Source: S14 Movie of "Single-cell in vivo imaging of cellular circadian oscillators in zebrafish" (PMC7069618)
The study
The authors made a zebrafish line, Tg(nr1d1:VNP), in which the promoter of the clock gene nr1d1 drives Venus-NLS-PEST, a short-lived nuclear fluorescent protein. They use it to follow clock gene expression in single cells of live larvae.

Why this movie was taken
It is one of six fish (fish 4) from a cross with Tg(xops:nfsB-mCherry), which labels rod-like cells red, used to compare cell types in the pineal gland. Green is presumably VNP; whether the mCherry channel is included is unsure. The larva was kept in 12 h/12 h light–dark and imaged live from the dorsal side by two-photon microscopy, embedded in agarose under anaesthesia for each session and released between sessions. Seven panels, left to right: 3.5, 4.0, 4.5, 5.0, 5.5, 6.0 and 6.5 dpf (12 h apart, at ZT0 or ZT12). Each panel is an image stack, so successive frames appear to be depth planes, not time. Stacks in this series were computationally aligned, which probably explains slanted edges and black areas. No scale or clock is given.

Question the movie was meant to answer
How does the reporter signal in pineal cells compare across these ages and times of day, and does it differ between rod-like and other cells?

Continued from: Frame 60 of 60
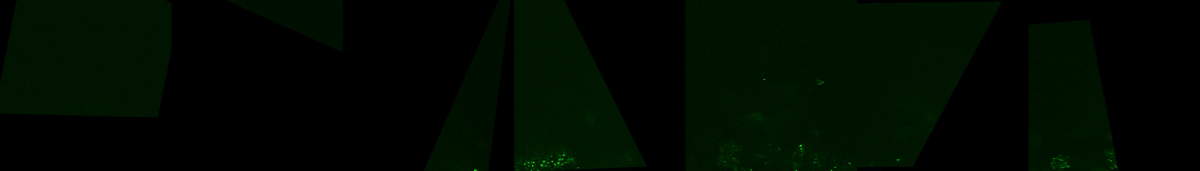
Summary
The pineal gland senses light and runs a clock in each cell. CLOCK–BMAL drives nr1d1, whose product represses bmal1, and short-lived nuclear VNP reports that promoter's recent activity. The movie moves through depth, so only the seven panels give time (3.5–6.5 dpf, every 12 h).

Superficial planes (frames 1–13) cross overlying tissue and probable pigment cells. Reporting pineal cells resolve from about frame 17, giving way to deeper ones until about frame 56. Nuclei swelling or fading along the stack reflect focus, not promoter switching.

Output is weak at 3.5 dpf. At 4.0 dpf a few end, flank and interior cells strengthen while most stay faint. Many more cells report clearly at 4.5 dpf, and output is strongest at 6.0–6.5 dpf. The rise is uneven: many nuclei are dimmer at 5.0 than at 4.5 or 5.5 dpf, even when each is taken at its brightest plane. Similar arrangements recur between sessions, so rising output probably occurs largely within existing cells as the gland matures, with a probable daily rhythm on top.

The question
The movie answers this only partly. VNP signal increases with age across the pineal, with marked differences between neighbouring cells (frames 22, 32 and 43). Over the full depth, nuclei of middle rank roughly triple from 4.0 to 4.5 dpf, fall by about 40% at 5.0, recover at 5.5 and keep rising to 6.5 dpf. The brightest cells show no dip, but many saturate from 4.5–5.0 dpf on, which could hide one. There is no fall at 6.0 dpf in this fish, so the evidence for a rhythm rests mainly on the 5.0 dpf dip. Of two sibling fish of the same cross, one dips at 5.0 and 6.0 dpf and the other clearly only at 6.0, which supports higher output at half-day ages. Some of the session-to-session difference could still come from imaging conditions, and a fish kept in constant darkness shows a slight dip at 5.0 too. Panels carry no ZT labels; if ages are counted from lights-on, half-day ages would be dusk (ZT12). That would need a lag of VNP behind its transcript, since larval nr1d1 mRNA is reported high early in the subjective day (PMC13306773). Rod-like and other cells cannot be compared because no mCherry is visible in any frame. Unsaturated intensity per tracked cell, with the rod marker, is needed.

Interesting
1. *Early strong cells.* The end group and a nearly symmetrical pair of flank cells lead at 4.0 dpf (frames 26–30). The pair is already among the brighter cells at 3.5 dpf, then rises about 2.5–3.4-fold in 12 h while the side nuclei hardly change. I am confident of these leaders and of the pair's recurrence, which suggests that particular cells, perhaps one cell type, mature first. Following the pair in several fish with rod, cone and projection-neuron markers would test it.

2. *Groups that may differ in rhythm.* The eight brightest nuclei exceed those of middle rank about tenfold at 4.0 and 5.0 dpf but only about fivefold at 4.5 and 5.5 dpf. Phase, amplitude or baseline could differ by cell type. Confidence is moderate that the contrast is real, since it survives comparison over full depth, but low for its cause, since saturation could flatten rhythms. Unsaturated imaging every 2–4 h, in light–dark and constant darkness, with cell-type markers, would test it.

3. *Signal outside nuclei.* Inward bands and a thin tail at 6.5 dpf (frames 30–38), and a narrow link between two nuclei that recurs at 3.5 and 4.0 dpf (frames 40–43), could be cell processes containing some Venus. The central haze grows about sixfold with age and dips at 5.5 dpf, which fixed autofluorescence would not do. Confidence is moderate; overlapping nuclei or growing outer segments remain possible. A membrane marker, a nuclear counterstain and non-transgenic siblings would test it.

